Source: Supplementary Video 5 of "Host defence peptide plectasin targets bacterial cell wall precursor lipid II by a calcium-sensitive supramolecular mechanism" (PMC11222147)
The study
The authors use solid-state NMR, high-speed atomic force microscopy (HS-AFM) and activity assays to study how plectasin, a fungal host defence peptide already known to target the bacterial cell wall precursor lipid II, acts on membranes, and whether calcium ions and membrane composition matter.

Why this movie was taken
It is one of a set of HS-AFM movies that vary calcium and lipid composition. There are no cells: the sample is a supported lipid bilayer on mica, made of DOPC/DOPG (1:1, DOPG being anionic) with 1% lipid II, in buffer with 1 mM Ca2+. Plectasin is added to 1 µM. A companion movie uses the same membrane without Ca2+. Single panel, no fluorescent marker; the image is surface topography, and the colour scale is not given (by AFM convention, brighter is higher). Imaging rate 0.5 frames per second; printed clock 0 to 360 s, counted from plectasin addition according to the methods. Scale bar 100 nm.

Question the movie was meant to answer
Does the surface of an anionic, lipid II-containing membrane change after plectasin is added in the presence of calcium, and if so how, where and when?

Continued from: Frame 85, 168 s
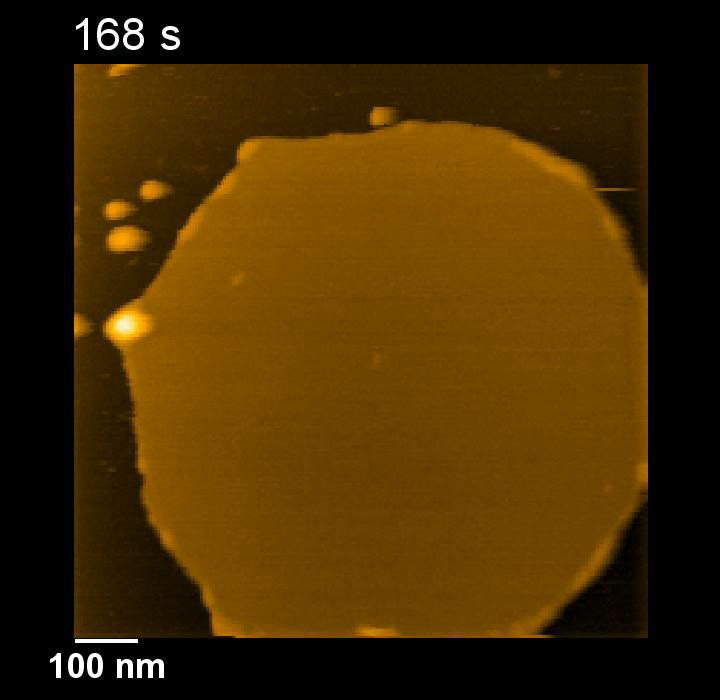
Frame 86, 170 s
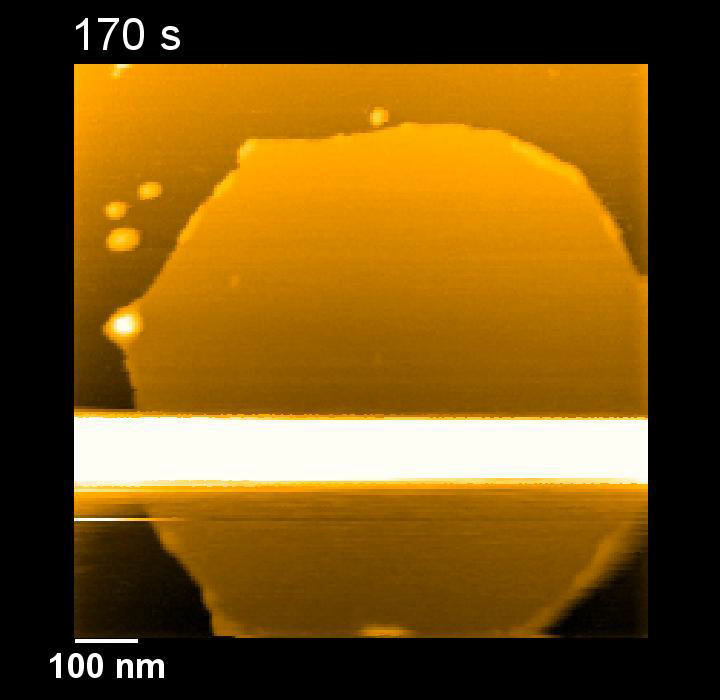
The membrane does not visibly change further in these 2 s: the raised strip on its upper-right shoulder keeps its place and length, and the visible interior stays level. The bright band across it is a brief loss of height control and not a peptide layer: it spans bare mica and membrane alike with straight edges. The overall brightening also includes the mica, so it is not membrane thickening. Where both are visible above and below the band, the rim and its particle contacts keep their positions, so the angular outline remains held and no lipid is visibly lost. A strip a little over 100 nm wide is hidden, including the faint spot near the neighbouring membrane, and cannot be scored.

The extra spots beside the mica particles and tall rim body have vanished together, along with the particles' shoulders, which supports the reading of them as tip repeats. The compact remnant stays put but looks weaker, and the central bump is barely detectable. Their clearer appearance at 168 s was therefore probably a tip effect, and neither shows growth into a plectasin–lipid II assembly.

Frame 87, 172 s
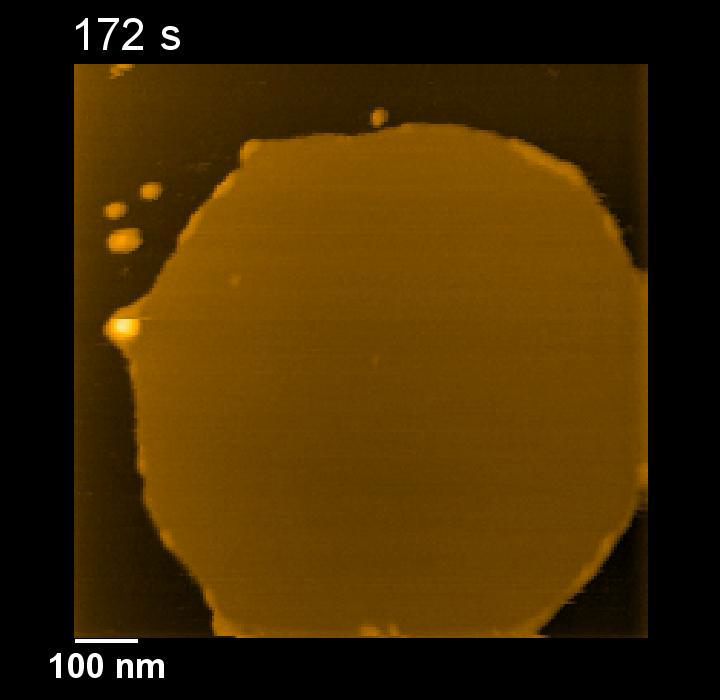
The bilayer comes through the loss of height control intact. The strip hidden at 170 s is level and continuous, with no pore, domain or raised layer, which confirms the band was not peptide. The left rim runs unbroken through it and matches the stretches seen above and below, so the tip did not visibly tear away lipid. The raised strip on the upper-right shoulder is sharp again and about 25 nm wide, with a shorter raised segment lower on the right rim. The response to plectasin therefore remains confined to the membrane edge.

The edge keeps its particle-held outline. Beside the small particle at the top, the rim shifts by only about 10 nm and dips slightly, small enough to be edge fluctuation or scan noise. The tall rim body's flat top begins at a single scan line, so it is more likely a tracking jump than material lost.

The compact remnant and central bump are clearer again but have not moved measurably, so their contrast follows imaging conditions rather than peptide accumulation. The faint spot near the neighbouring membrane cannot be identified, even with that strip back in view.

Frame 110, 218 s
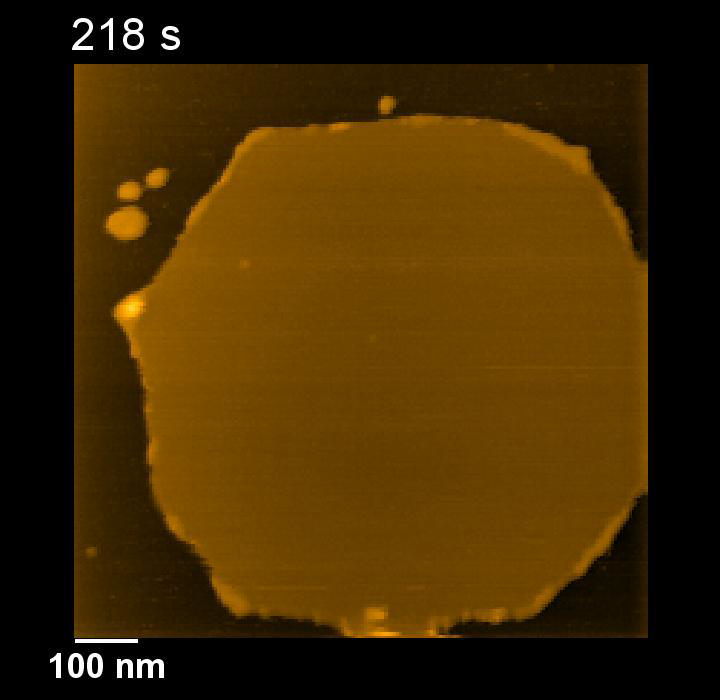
The raised zone at the membrane edge grows slowly, while the bilayer interior remains level and continuous at 218 s, with no resolvable pore or domain. The strip on the upper-right shoulder gains nearly half its area from 172 s and is about 30 nm wide; its outer end forms a sharper corner over the last 8 s. Short raised segments also thicken lower on the right rim and along the lower-right rim. Slow widening at several edge sites fits recruitment of peptide and lipid to existing nuclei better than passive smoothing. Elsewhere the outline relaxes: the knob at the upper-left corner persists to 210 s, then gives way to a rounded corner by 218 s, as line tension would favour.

On the mica, the largest nearby particle becomes broader and rounder, mainly by 196 s, while its high centre dims. It was probably a thicker body spreading into a flat disc, though it may also have gained lipid. The disc still stands above the original bilayer, so it is not plain bilayer and could be the same material as the raised rim. The middle particle moves roughly 15–20 nm toward its smaller neighbour without merging.

The compact remnant stays put, and the central bump moves about 20 nm relative to it without growing. The tall lower-rim material returns to view with drift, so it is not new.

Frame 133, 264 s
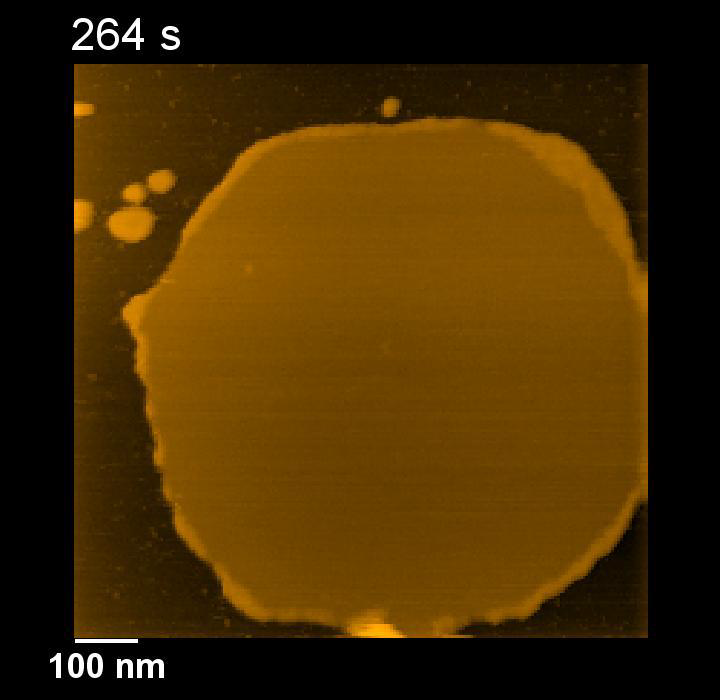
The raised zone at the membrane edge now begins to spread into the bilayer. At the upper-right shoulder it was a narrow wedge about 30 nm wide at 218 s and grew slowly until about 248 s. In the next 16 s its area rises by more than half, and it reaches about 50 nm wide with a distinct inner boundary. Thinner raised borders become more continuous around the rest of the rim. Edge tracking could contribute to these, but hardly to the broad shoulder. Faster growth once a zone is established fits recruitment of plectasin–lipid II complexes to nuclei at the edge. In related work, plectasin and lipid II form dense carpet-like assemblies on membranes at both low and high calcium, more ordered with calcium [PMC13139365]; the identity of this zone is not reported here.

The nearby mica discs stand about as high as the raised zone, so they may be the same material. The third tall rim body loses its high centre between 240 and 256 s, probably flattening into the sheet. The central bump creeps roughly 15 nm relative to the fixed remnant; neither seeds a raised zone.

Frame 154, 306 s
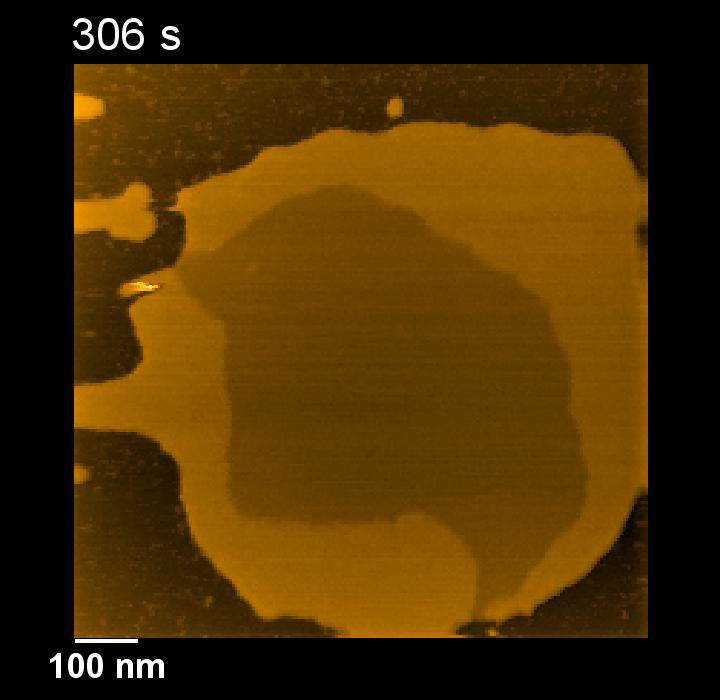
The raised zone now spreads rapidly from the membrane edge inward, covering roughly half the patch by 306 s. The upper-right front advances about 200 nm in 42 s, with a pause near 284–288 s and its fastest stretch afterwards. Separate fronts start along the top, right and lower rims and merge; no island appears in the interior, and the remnant and central bump seed nothing. The patch outline within view grows by only a few per cent meanwhile, so the fronts mostly convert or cover existing bilayer rather than adding new sheet.

Some supply still comes from outside. A raised strip lies across the mica to the left rim at 274 s, absent 2 s before; it runs along the scan direction, so the tip may have guided it. At 278 s the upper-left rim sends a raised tongue toward the mica discs, and by 282–284 s the tall lower-rim body has given way to a growing raised lobe. The mica discs join at the same height, so they are probably the same phase.

One per cent lipid II is too little for this patch alone to form so large a close-packed layer of complexes. The phase probably includes other lipids, perhaps anionic DOPG organised with plectasin and Ca2+. The rounded, merging fronts suggest it remains deformable.

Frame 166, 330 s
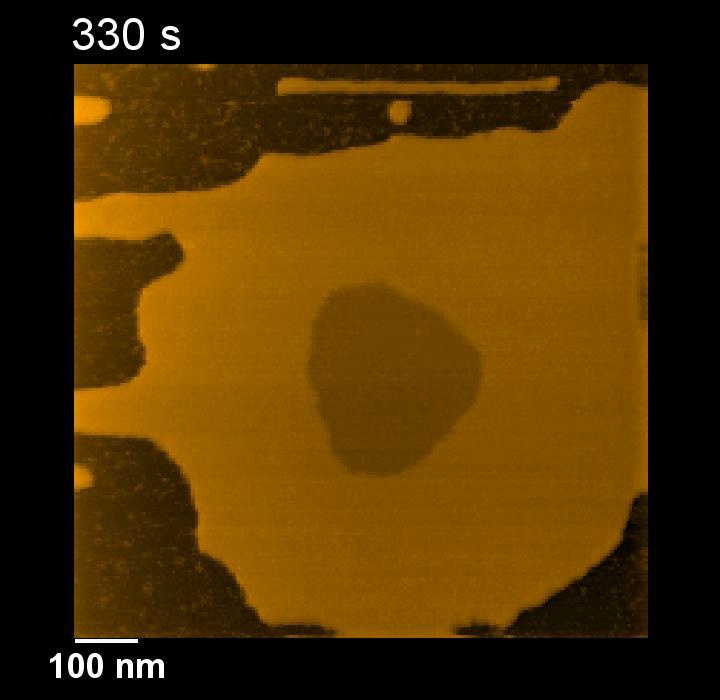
The raised phase is now enclosing and consuming the original bilayer, which shrinks by roughly three-quarters in 24 s to an island about 300 nm across. The mica strip has fused with the upper-left rim and the lower channel has closed by 308 s; the upper-left tongue closes by 314 s, isolating the low phase. After little change until 318 s, fronts resume advancing from all sides, removing a steady 8,000 nm² or so per second. None starts inside, and the compact remnant is overrun without seeding one, so growth still proceeds by extension of existing fronts.

A cusp on the lower boundary persists from 322 to 326 s, then smooths by 330 s, suggesting a deformable boundary under line tension. Plectasin and Ca2+ probably convert lipid at this boundary, although mixing of low-phase lipid into the raised phase is possible. The upper-right rim also bulges outward about 80 nm, so lipid is probably still being supplied from beyond the patch; inward conversion alone does not explain this. A straight raised bar appears on the mica within one image. It has the raised phase's height, spans several scan lines and is rounded at its ends, so it is probably real lipid laid down along the scan direction, perhaps drawn out by the tip.

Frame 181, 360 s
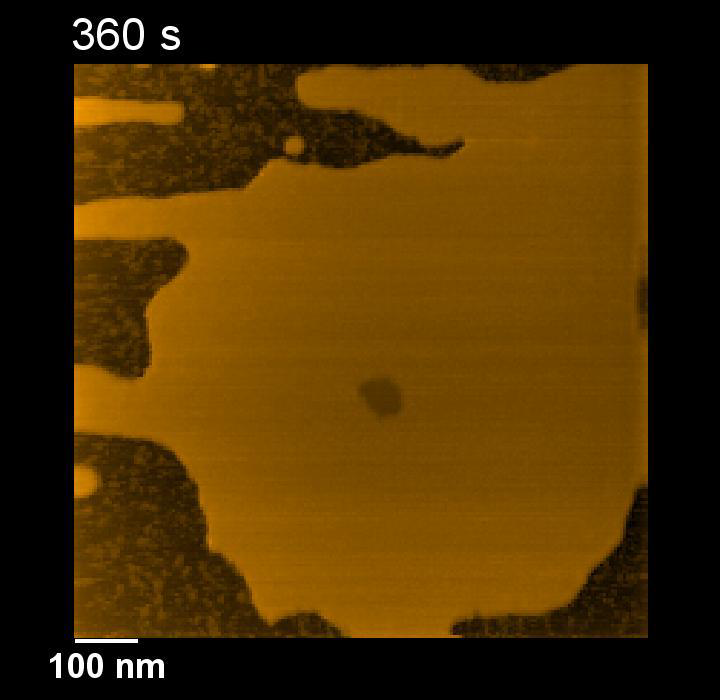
The raised phase has nearly finished replacing the original bilayer, but conversion slows as the last island shrinks. The island falls from about 280–300 nm across at 330 s to roughly 115 nm by 340 s, then only to about 65 nm by 360 s; its area loss drops from thousands of nm² per second to under 200 at the end. Line tension alone should close a smaller circle at least as fast in area, so the remaining low phase may be running short of lipid II, DOPG or available plectasin, or becoming enriched in excluded lipid such as DOPC.

Meanwhile, raised lipid still spreads over mica. At 332 s a finger from the upper edge reaches and replaces the small particle that had stayed beside the rim. It joins the straight bar by 340 s, showing that both are the same mobile material, and the hole they enclose closes by 350 s. A second strip lengthens along the scan direction by 356 s, so the tip may be guiding the spreading. The adjoining narrow cleft barely closes, suggesting a viscous or stiff phase. Peptide identity and calcium dependence still need independent controls.

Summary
Plectasin binds lipid II, which diffuses in the fluid bilayer; Ca2+ can interact with the anionic lipid and the peptide. For roughly the first 100 s the interior stayed level. Loose lipid bodies collected at the exposed edge, and from about 128 to 160 s some apparently merged into it, leaving an angular outline held at particle contacts.

Small raised spots sat on the upper-right rim from about 60 s. They joined into a strip about 150 nm long by 140 s, roughly 25 nm wide at 160 s. It grew slowly until about 248 s, then spread inward, covered about half the patch by 306 s, and left only a 65 nm low island at 360 s. The patch outline barely grew up to 306 s, so most of the advance converted or covered existing bilayer; raised lipid also joined from outside and spread over mica. The raised phase is probably a plectasin-driven assembly of lipid II with other lipids, but the movie does not show its composition.

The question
Yes: the surface changes after plectasin is added with Ca2+. A higher, continuous phase starts at the membrane edge, advances inward mainly after 248 s, and nearly replaces the original surface by 360 s. I saw no pores, and no raised island began in the interior. The 0, 88 and 112 s frames show the largely unmodified bilayer, 160–218 s the raised rim strip, 264–330 s the advancing fronts, and 360 s the near-complete state.

The movie answers what, where and when clearly, except for exact onset, because edge tracking blurs thin borders. It only partly addresses cause. In the Ca2+-free companion a raised layer also spreads across the bilayer, mostly after about 275 s, but it is rough and thread-like rather than smooth. Ca2+ is therefore not needed for covering the membrane; it more likely sets the order of the layer, as reported in related work [PMC13139365]. Controls without peptide or lipid II are still needed.

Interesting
1. Growth starts only at edges here, and slowly before it accelerates. Edges may offer easier nucleation, or a route for lipid and peptide from outside. Edge origin is fairly certain, its cause is not. Edges are not always required: the DOPC movie with Ca2+ shows small raised islands scattered through bilayer with no edge in view, and the Ca2+-free companion shows raised patches in its interior. Image a continuous DOPC/DOPG bilayer with Ca2+, then one with edges made deliberately.

2. The last island nearly stalls, from about 115 nm at 340 s to 65 nm at 360 s. It may be enriched in excluded DOPC or short of lipid II, DOPG or peptide. Confidence is moderate, as 20 s is brief. Image longer, vary lipid II and DOPG, and map labelled lipids.

3. The mica is smooth at 172 s but becomes granular from about 250 s, as the raised lipid begins to spread, while the membrane's own texture stays nearly unchanged. Plectasin, Ca2+ or lipid may coat the mica and make spreading easier. Confidence is low to moderate: a display change is unlikely, but tip changes could contribute, and scanning may guide the strips. Image bare mica with peptide and Ca2+, measure absolute heights, and rotate or pause the scan.

